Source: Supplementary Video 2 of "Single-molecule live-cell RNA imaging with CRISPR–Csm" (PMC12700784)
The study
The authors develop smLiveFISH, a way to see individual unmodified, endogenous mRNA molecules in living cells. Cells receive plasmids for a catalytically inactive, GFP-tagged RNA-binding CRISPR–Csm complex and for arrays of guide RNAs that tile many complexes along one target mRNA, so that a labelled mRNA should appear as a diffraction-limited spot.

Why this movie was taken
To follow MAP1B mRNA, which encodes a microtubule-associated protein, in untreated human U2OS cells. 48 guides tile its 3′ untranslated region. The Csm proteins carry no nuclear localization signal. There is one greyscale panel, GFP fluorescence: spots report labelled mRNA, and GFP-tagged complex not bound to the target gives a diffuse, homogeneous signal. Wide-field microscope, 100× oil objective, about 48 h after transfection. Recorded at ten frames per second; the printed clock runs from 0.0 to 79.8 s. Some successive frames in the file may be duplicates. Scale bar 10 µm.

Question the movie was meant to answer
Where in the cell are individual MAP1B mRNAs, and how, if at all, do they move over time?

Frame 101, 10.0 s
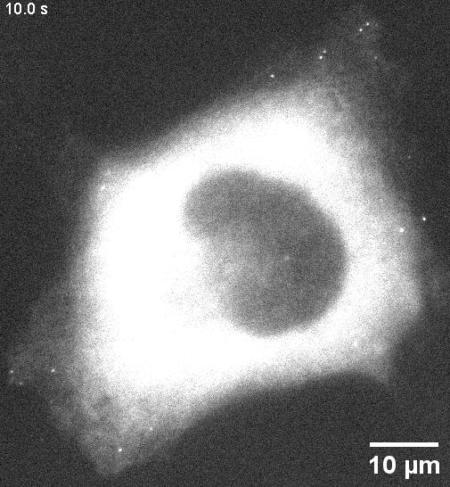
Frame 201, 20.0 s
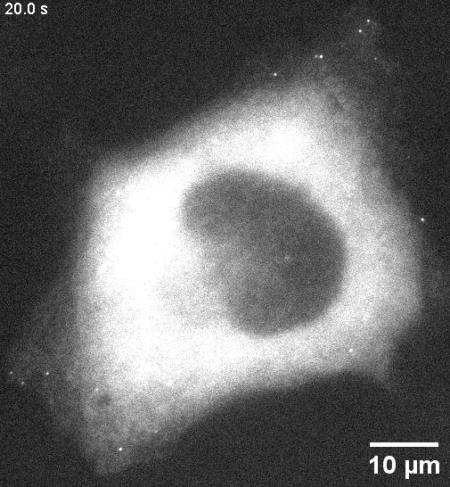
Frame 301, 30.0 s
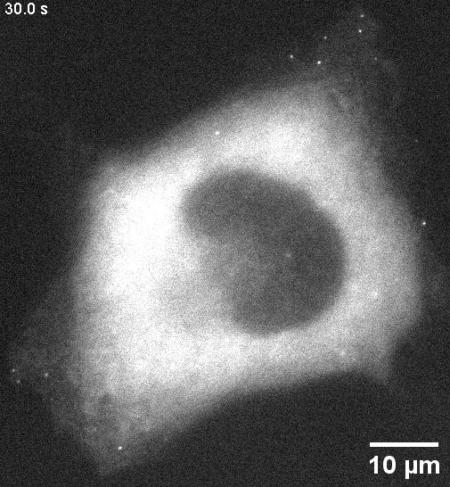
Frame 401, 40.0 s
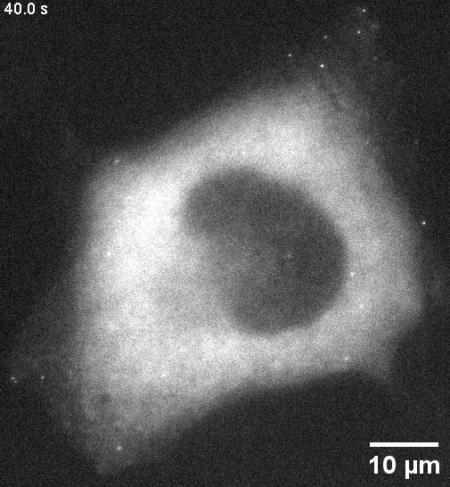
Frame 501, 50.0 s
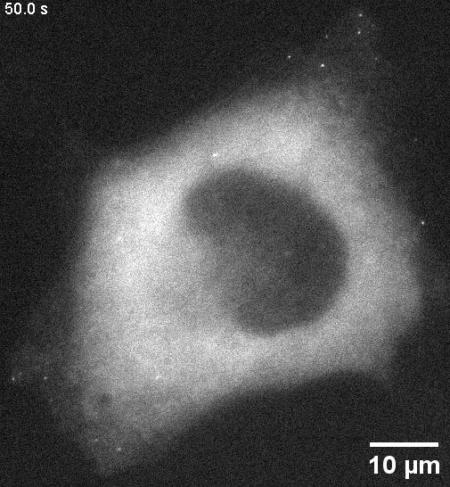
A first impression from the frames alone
One MAP1B mRNA shuttles fast in both directions, then docks for the rest of the movie. Frames: one spot leaves the tip cluster, runs in and out along almost straight legs of several micrometres at roughly 1.5 µm/s, passes a near-stationary neighbour twice, stops near 22 s and stays docked between that neighbour and the tip. Established: such speeds and reversals suit microtubule motors. Inference: one mRNP carries opposing motors, or rides an organelle such as an endosome, and can then be captured locally. The docking site is on the shuttling path, not at the starting tip, so it may be a specific capture point that earlier passes ignored. The background predicts spots, not a complete run-and-dock sequence on one molecule.

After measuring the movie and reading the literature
One messenger RNA shuttles, then parks near edge
One labelled MAP1B RNA spot left the tip of a cell protrusion, ran inward and outward several times at motor-like speed, then stopped beside the cell edge for the last 58 seconds; the source paper already plots and explains this same spot.

The sequence is real in one spot of one cell. What moves it and what holds it were not tested here: nothing but the RNA is labelled.

A bright spot beside the tip group of the upper protrusion stays put for 3.6 s, then runs inward, reverses outward, runs inward again past a still neighbour, pauses for about 3.6 s, runs inward once more, and finally runs outward and stops near 22 s. The legs are straight at 1.5-2.0 µm/s. The MSD exponent is about 1.9 in the three legs tested. The spot then stays within 0.4 µm to the end.

The obvious worry is a swap of identity where the runner meets its neighbour. The two differ in brightness, and each keeps its own across both meetings, although their images merge briefly. Other spots do not move with it, so drift is excluded.

One part of the reading fails. The docking site was said to lie on the shuttling path, so that earlier passes had ignored it. The last outward leg takes a diverging path, and the dock is 1.24 µm from the inward track. It is nearer the cell edge than the start, the pause or the turns under all 12 edge definitions tried. An outward run ending at the periphery explains the stop more simply. The second long runner in this protrusion also ended nearer the edge and stayed.

Results against that view: of six other runs checked in the cell, two ended slightly farther from the edge, and the neighbour drifts inward after 22 s. In the puromycin movie a MAP1B spot also backs up 4.7 µm and resumes outward, but it retraces its own path and no docking is seen. So reversal repeats in 1 of 3 other movies; the path change and the dock after reversal repeat in none. Video 4 gave only short runs, and the NOTCH2 movie was judged by eye.

The source paper already reports this. It says MAP1B mRNAs move to the edge and remain relatively static, sometimes move back and then out again, and pause; it names region 2 of Fig. 3e-g and this movie. That kymograph shows this spot's last inward leg, outward leg and flat docked line. Fig. 4e left shows both tracks and an arrow on the held spot. Only the first reversal, the pause and the path change go unmentioned. Close relatives are KIF1C transport of single mRNAs to protrusions and docking of beta-actin mRNA after directed runs.

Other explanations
1. Identity swap at the neighbour: about 3%. Against: amplitudes distinct and kept on both sides, 2 of 2 crossings. For: fits merge briefly.
2. Diffusion or flow: under 1%. Against: MSD exponent 1.88-1.95, reversals, static neighbours.
3. Stage or cell drift: under 1%. Against: other spots in the crop do not follow.
4. Riding an endosome or lysosome rather than a direct motor link: about 35% within the motor explanation; untested, no marker.
5. Specific local docking point: about 15%. For: sudden, tight 58 s hold. Against: 1 event, 1 visitor, never approached earlier, edge-proximal.
6. Aggregate or multi-mRNA granule: about 10%. Against: diffraction-limited width (sigma 1.0 px) and smFISH colocalisation in Fig. 3a,b; single copy is not proven in this movie.

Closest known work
PMC12700784 (source, opened): nearest; same molecule, same reversal and stop. Left over: first reversal, pause and path change, undescribed.
PMC11275710 (preprint, opened): same statement.
PMC8594469 (opened): KIF1C carries single mRNAs on microtubules to protrusions; discusses back-and-forth motion and a motor-to-anchor switch. Differs: other mRNAs.
PMC9804286 (opened): axonal beta-actin mRNA runs, then docks, often at actin patches. Differs: neuron, other mRNA, docking partner imaged.
PMC12002053 (opened): KIF1C-CNBP adaptor; anchoring discussed.
PMC2585615 and PMC5125753 (abstract only): oskar and bicoid move actively in all directions; bicoid is then anchored.

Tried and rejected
Identity swap (amplitude test), drift (static spots), diffusion (MSD exponent), duplicate frames (none in the analysed set), saturation (none). Docking on the earlier path: rejected by distance. Recurrent stops at the docking site: none, site empty before 21 s. Path change as a general feature: not repeated in Video 3. Outward bias of all runs in the cell: not supported, 4 of 6 other runs. My straight-line kymograph loses the docked spot at its band edge; the tracker holds it. The automatic run finder breaks the known runners at crossings, so it undercounts.

